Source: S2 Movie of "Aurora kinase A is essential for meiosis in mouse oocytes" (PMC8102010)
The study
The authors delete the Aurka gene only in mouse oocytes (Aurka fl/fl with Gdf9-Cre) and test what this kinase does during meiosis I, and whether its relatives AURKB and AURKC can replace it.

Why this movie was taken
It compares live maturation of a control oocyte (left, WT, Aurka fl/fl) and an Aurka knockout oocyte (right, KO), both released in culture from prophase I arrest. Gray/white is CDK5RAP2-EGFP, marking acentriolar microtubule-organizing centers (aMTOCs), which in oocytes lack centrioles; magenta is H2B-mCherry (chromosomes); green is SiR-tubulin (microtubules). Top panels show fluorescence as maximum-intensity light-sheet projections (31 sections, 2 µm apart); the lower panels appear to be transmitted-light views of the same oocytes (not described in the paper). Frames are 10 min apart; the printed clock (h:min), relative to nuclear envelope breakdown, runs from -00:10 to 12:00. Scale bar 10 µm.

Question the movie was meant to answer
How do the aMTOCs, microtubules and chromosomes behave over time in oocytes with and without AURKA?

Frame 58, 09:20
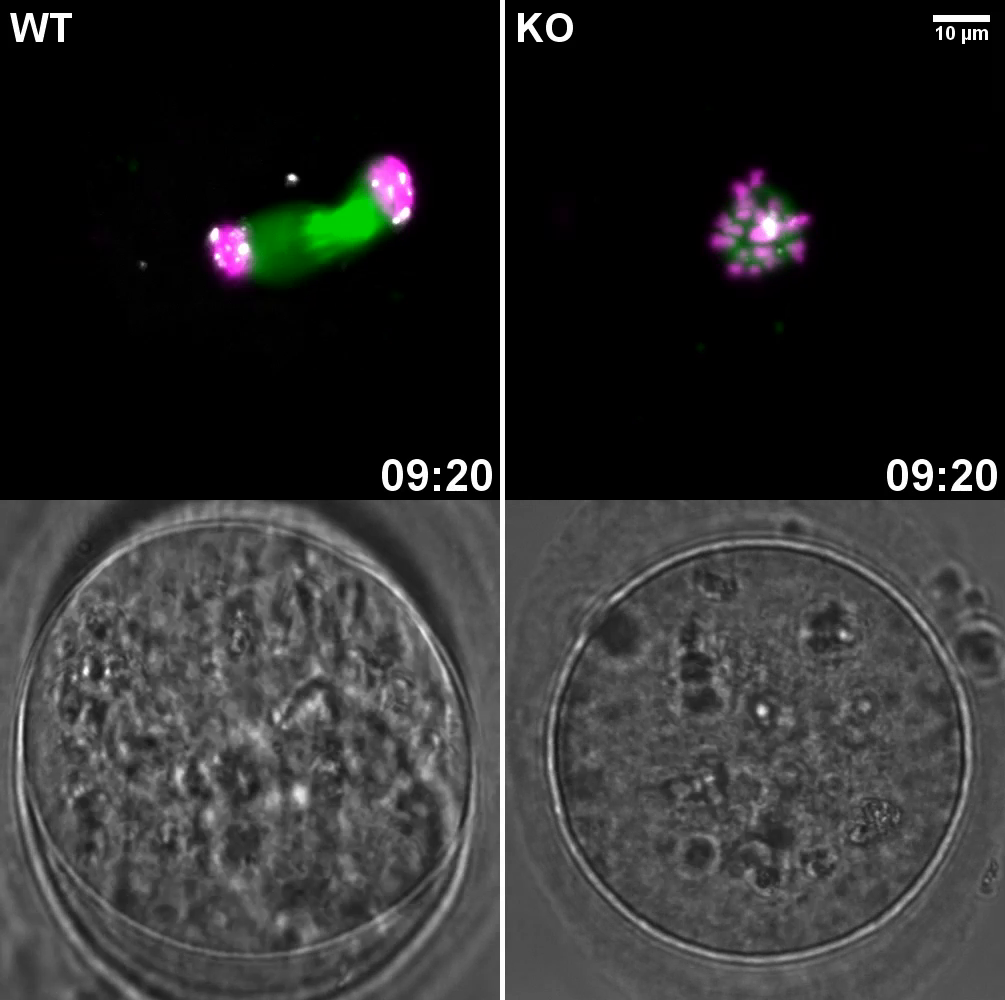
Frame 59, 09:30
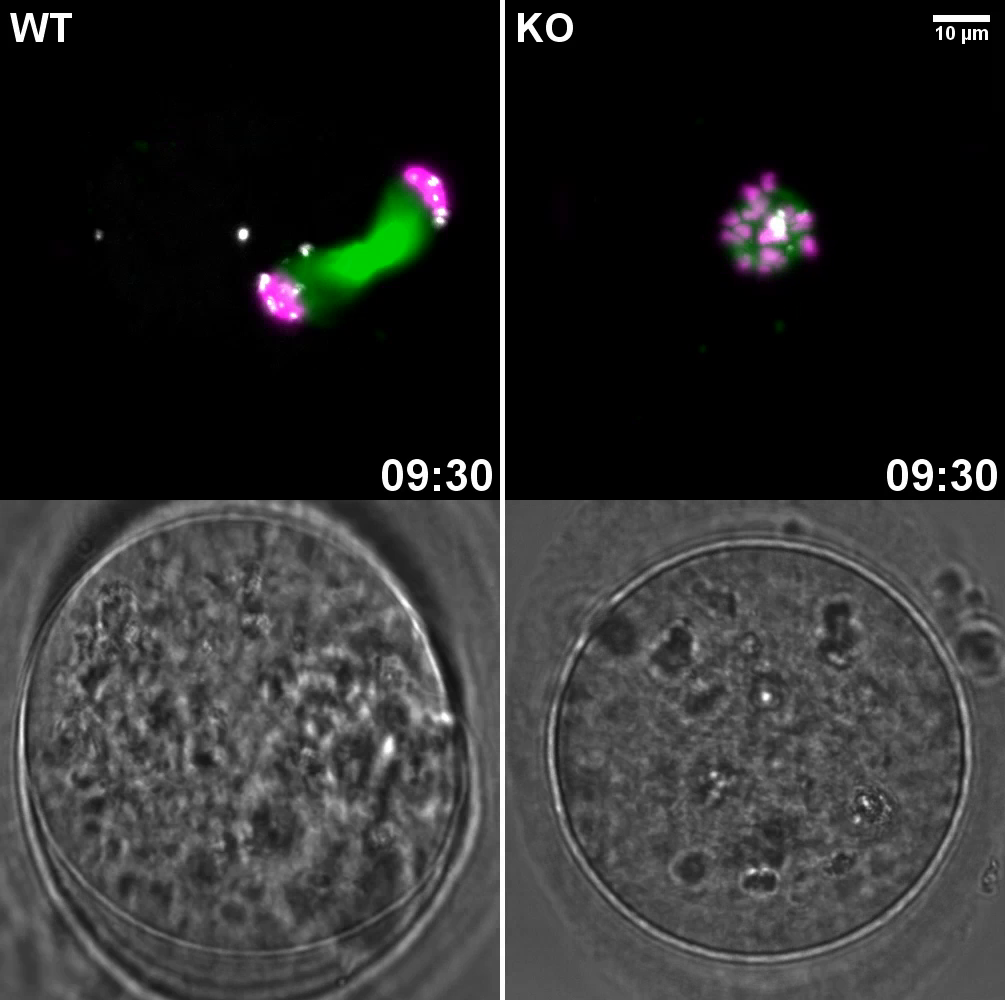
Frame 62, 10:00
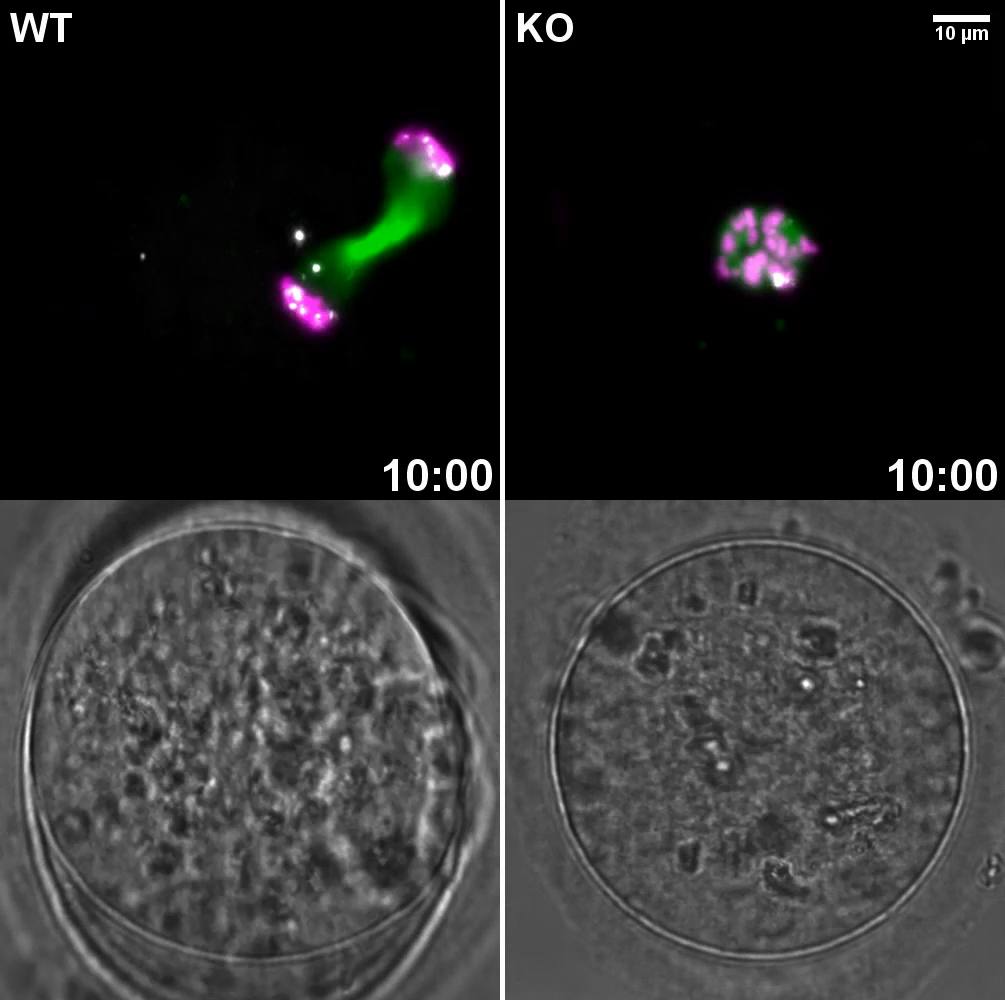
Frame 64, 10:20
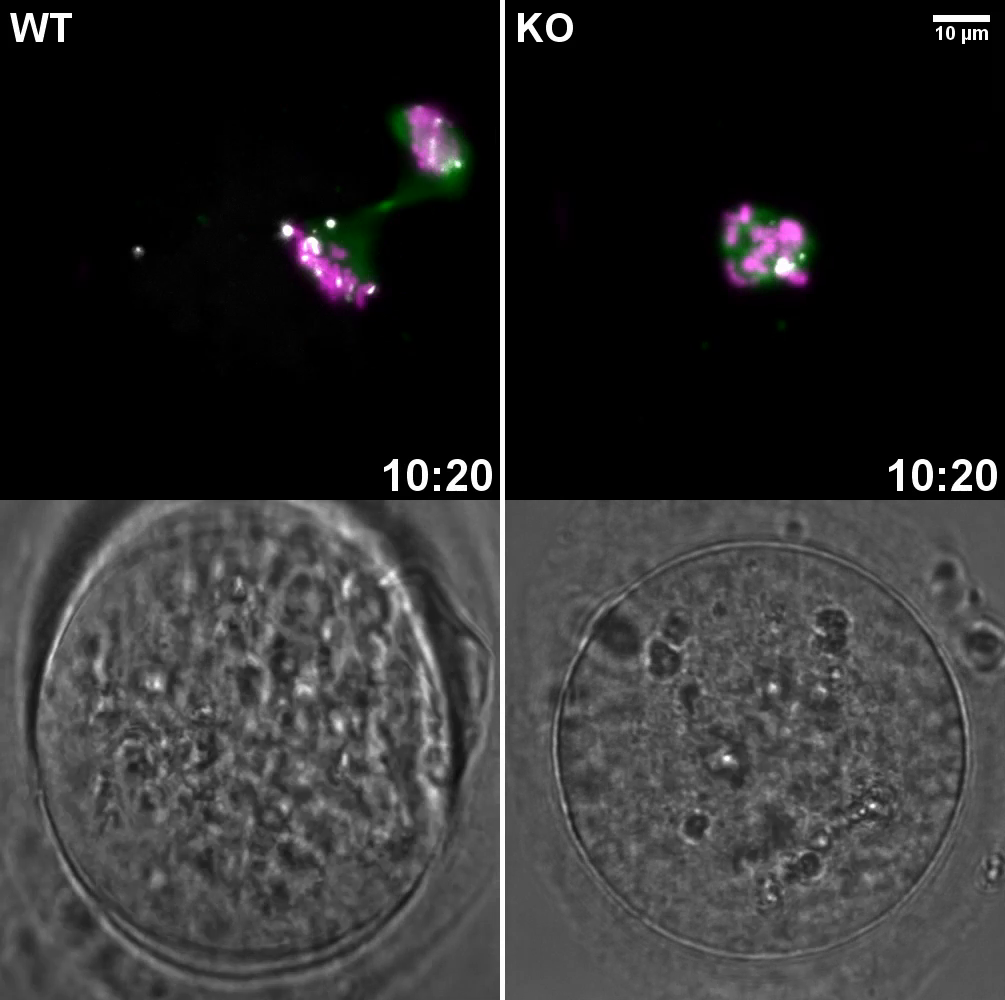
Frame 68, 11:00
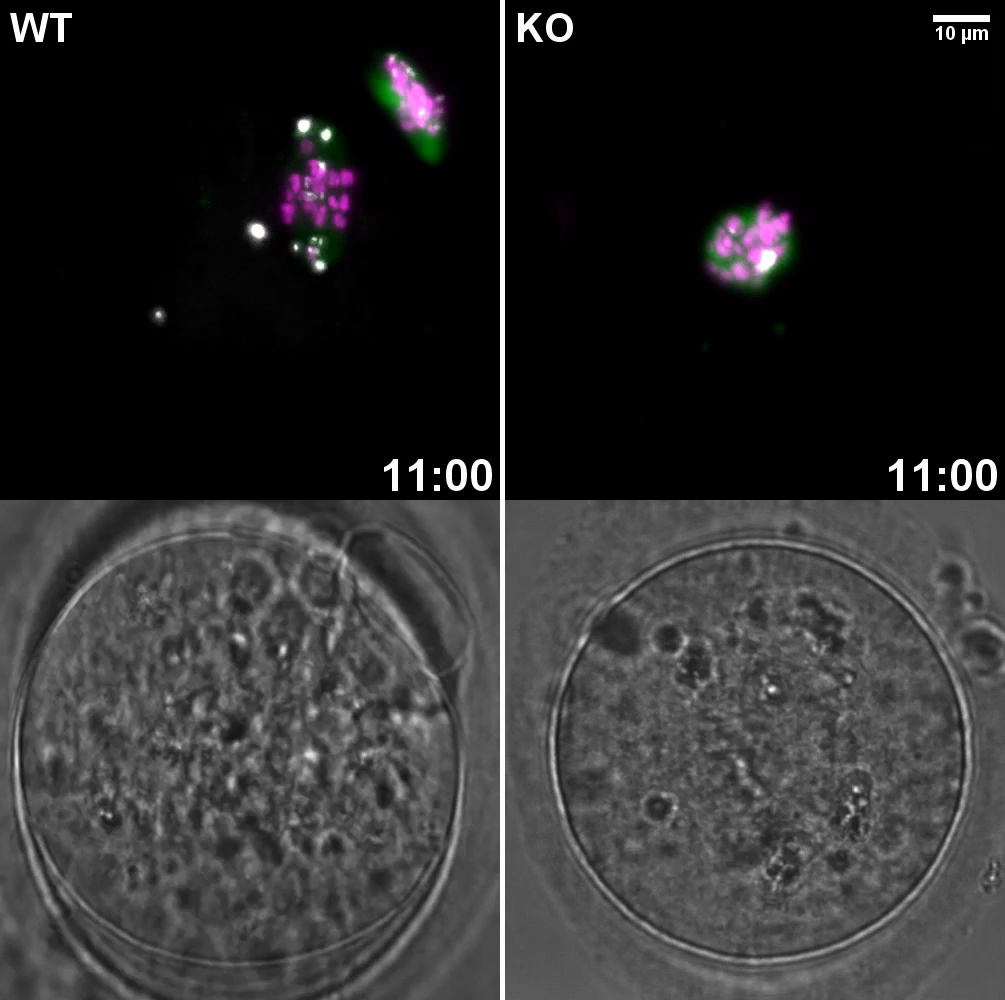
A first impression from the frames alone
The meiosis II spindle seems to form along the telophase chromosome plate, roughly across the meiosis I axis, with no microtubule-ball stage. Seen: at 10:00-10:20 the retained chromosomes form a plate across the end of the MI spindle, with CDK5RAP2 foci scattered along it and at its edges. By 10:30 chromosomes and foci string out along the plate direction, with foci at both ends. By 10:40-10:50 this is an elongated bipolar spindle, which then shortens as chromosomes gather centrally. No round ball with peripheral chromosomes appears, unlike in meiosis I, where bipolarity took hours. Inference: the one inherited pole may be split by spreading sideways along the plate edges, so that fragmenting poles at anaphase I supplies material for both MII poles. Fragmentation would then be a preparation for the next spindle. The reorganising spindle also turns, so the angle is only a projected estimate.

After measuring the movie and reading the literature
Second egg spindle forms fast, angle varies
In one control mouse egg the second division spindle spreads out along the sheet of retained chromosomes within about 20 minutes with no round stage seen, but this complete pattern was found in only 1 of 5 eggs that could be followed.

Tests that are missing come first. The claim needs 3D axes in many oocytes, single-focus tracking or photoconversion, and blocking of fragmentation at anaphase; none is possible on 10 min projections, and a threshold series on the foci was not run. The repeat test that could be run came out against the general claim: the full pattern is in 1 of 5 oocytes.

A mouse egg passes from first to second meiotic division without an interphase and must turn half of one spindle into a whole new one. The reader saw, in one control oocyte, the new spindle forming along the chromosome plate, across the old axis, without a ball, and proposed that the inherited pole is split sideways.

The sighting holds in that oocyte. From 10:00 to 10:20 the plate lies 76-88° across the old axis and lengthens from about 12 to 20 µm. At 10:30 the first separate tubulin shape is already elongated, 29° from the plate and 59° from the old axis; by 10:40 it is 44° from both. Its MI ball was obvious. The polar-body plate turned only 3°, so rotation does not explain the angle.

It does not generalise as written. The rescued knockout goes across the axis after a round frame; one WT forms a compact ring and then an axis about 43° off; another WT starts 20° from its old half-spindle in a turning egg; a reversine-treated WT forms a ball.

For pole origin there is one oocyte. CDK5RAP2 foci on the plate end at both ends, which are 2.0:1 at 10:30, 4.4:1 in the single frame 10:40, and 1.3:1 at 10:50. Raw signal rises about 2.3-fold by 11:40, but a free cytoplasmic focus brightens too, and relative to it there is no clear trend. One off-plate focus, probably cytoplasmic, adds about 18%. So inherited foci can account for both poles; that fragmentation serves this purpose is untested.

The figures I opened end before this stage or show single late frames, and the text does not discuss it. A 3D study of six oocytes already reports fast prometaphase II with poleward runs and return and no equatorial ring, covering the string-out and gathering. MI MTOC fragmentation, and the idea that mitotic fragmentation prepares the next array, are in print. I found no account of MI pole foci passing to both MII poles, but only open papers were searched and one key lead was unavailable.

Best reading, about 75%: ordinary fast prometaphase II starting from a flat chromosome sheet.

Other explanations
(1) The fragmented inner MI pole is split along the plate and seeds both MII poles: as a source of material, about 50%; as a purpose of anaphase fragmentation, about 10% and untested. For: plate foci reach both ends; ends are within 1.3:1 by 10:50; the egg-set signal relative to a free cytoplasmic focus shows no clear trend (2.7-3.7 before, 1.9-3.2 after), so no extra recruitment to poles is needed. Against: raw total rises about 2.3-fold from 10:20 (812) to 11:40 (1870); an off-plate, probably captured focus supplies about 18% (150 of 812) at 10:20; foci were not tracked one by one.
(2) Projection or whole-egg rotation makes the angle: about 35% as contributor. For: 2D only; eggs in S1 and S2 turn strongly. Against: in S2 the polar-body plate moved only 112° to 115° between 10:20 and 10:40.
(3) A ball stage shorter than 10 min was missed: about 40% for S2. For: sibling round stages last one to three frames. Against: the plate is elongated in the frame before and the spindle in the frame after.
(4) Tracking artefact: under 5%; raw frames show the same.

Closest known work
Nearest: PMC6680117 (opened by keyword), 3D tracking of 6 mouse oocytes from anaphase I to metaphase II. Same: fast prometaphase II (70 ± 20 min against about 4 h in MI), chromosomes move poleward in parallel and come back, no equatorial ring. Left as new: projected MI-plate-MII angles and the fate of CDK5RAP2 foci, in one oocyte.
PMC4501430 (opened by keyword): three-step MTOC fragmentation in MI; notes mitotic anaphase centrosome fragmentation as possibly preparing the next array; the passages read do not follow MI pole foci into MII.
PMC4418673 (opened): rapid reassembly of a bipolar spindle after MI; MI ball stage; no axis or foci.
PMC2556383 (opened): MI and MII assembly differ in TPX2/Ran need; no geometry in passages read.
PMC8448345 (abstract only): MII spindle kept parallel to cortex.
PMC5674873, PMC6071224 (opened by keyword): nothing on this step. PMC4319955: no keyword match. PMC2064441: not available.

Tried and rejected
My own earlier reading that the poles start about 4:1 unequal and take an hour to balance: rejected, since the same list gives 2.0:1 at 10:30 and 1.3:1 at 10:50, so 10:40 is an outlier frame. My earlier reading that the egg-set total is steady (812 to 777): rejected, since neighbouring frames give 1031 and 1082. A tracker that followed the nearest chromosome mass switched to the polar body in S1 WT and, in S2 frame 69, to the cytoplasmic focus; those values were dropped and S1 WT, S3 WT and S3 reversine were remeasured with two-centre assignment and overlays. Chromosome-only axis in S2 after 10:30 rejected because the cytoplasmic focus enters the mask. That this focus joins a pole: rejected, it touches near 11:20 but is separate at 11:30-12:00. Not run: threshold series on the foci, 3D angles, single-focus tracking.

